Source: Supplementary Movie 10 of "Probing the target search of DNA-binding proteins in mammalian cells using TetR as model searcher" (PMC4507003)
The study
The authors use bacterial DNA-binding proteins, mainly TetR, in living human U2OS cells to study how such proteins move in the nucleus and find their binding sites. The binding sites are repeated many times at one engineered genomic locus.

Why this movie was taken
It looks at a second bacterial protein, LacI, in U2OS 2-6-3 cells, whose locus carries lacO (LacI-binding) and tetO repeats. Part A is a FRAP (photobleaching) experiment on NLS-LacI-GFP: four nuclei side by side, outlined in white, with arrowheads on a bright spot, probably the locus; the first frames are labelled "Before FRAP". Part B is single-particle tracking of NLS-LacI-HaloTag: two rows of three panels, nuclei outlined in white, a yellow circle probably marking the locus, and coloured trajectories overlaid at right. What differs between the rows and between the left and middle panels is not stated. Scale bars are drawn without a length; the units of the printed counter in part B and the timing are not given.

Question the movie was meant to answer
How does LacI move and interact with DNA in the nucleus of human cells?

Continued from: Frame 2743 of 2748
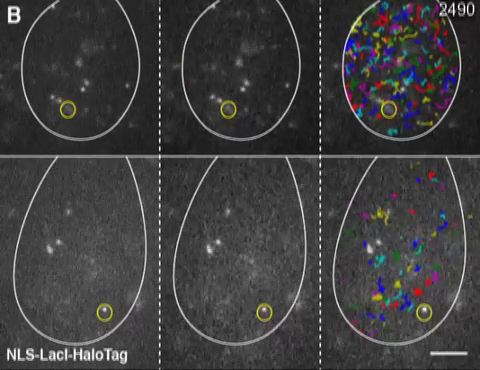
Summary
NLS-LacI-GFP enters the nucleus and divides between a diffuse nucleoplasmic pool and one compact focus, probably the lacO array (frame 1). Bleaching a nucleoplasmic circle (frame 31) left a dark hole. In all four nuclei it refilled to its pre-bleach level relative to its surroundings, half within about 20 frames and most within 70, so LacI there is mobile with no detectable held fraction. The arrays were not bleached.

Single NLS-LacI-HaloTag molecules then show finite contacts with native chromatin. Most points appear in only one sampled image, while a few sites hold signal far longer, such as one near the lower nucleus's edge from counter 0 to 210, with dark flickers near the end. Tracked molecules mostly stay local, consistent with chromatin motion, short hops or nearby rebinding.

The arrays are occupied longer but not constantly, and change in steps. The lower one loses signal at 1140 and regains it at 1185, dims at 1780–1850 and recovers by 1860, empties at 2220 and refills at 2305. The upper one is bright until about 710, mostly weak after 805, holds a point at 2105–2255, is empty at 2260–2275 and holds another from 2285 to 2455.

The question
The movie answers this partly. LacI moves through the human nucleus as a mostly mobile protein (frames 31–253), making many contacts of widely varied length with native DNA or chromatin and being retained longer at its probable operators (frames 259–2743). Array regain at new places within the circle, as at counters 1185, 2285 and 2305, suggests exchange with the mobile pool.

It does not show how LacI travels between contacts, because fast molecules blur and only slow ones are tracked. Sliding, hopping and chromatin motion cannot be separated. No molecule was tracked into an array; one wandered beside the upper array and away (1780–1820). Without time or length units, diffusion and residence times cannot be given. In E. coli, non-operator contacts last about 5 ms [PMC8286828] and operator binding about 9 min [PMC6765135], so pauses lasting many images need not be ordinary non-operator contacts. Bleaching, dye blinking or focal loss can mimic unbinding.

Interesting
Array occupancy rises and falls separately in the two nuclei (counters 1130–1185, 2105–2490), often in single steps. This could mean few labelled molecules exchanging at many operators. Confidence is moderate, because depth changes, array motion or blinking could contribute. Marking the array independently through tetO, imaging in three dimensions and adding IPTG, which weakens operator binding, would test it.

Some off-array sites stay occupied unusually long, such as the upper nucleus's near-boundary site from 985 to 1220. They may be operator-like sequences or accessible pockets. Confidence is low. The lower nucleus's mid-nuclear site, lit from 375 to 655 with a faint remainder afterward, hardly moves and may be stuck dye or a camera artefact. A DNA-binding mutant, dye-only controls and genomic mapping of LacI would help.

Tracks fill the upper nucleus but are sparser in the lower one and concentrated between mid-nucleus and array (frames 1381, 2743). Uneven chromatin accessibility could cause this. Confidence is low, because labelling, focus, undisclosed differences between rows or bleaching could too; distinct points per image in the lower nucleus fall to about a third. Simultaneous chromatin imaging with matched labelling across many cells would test it.

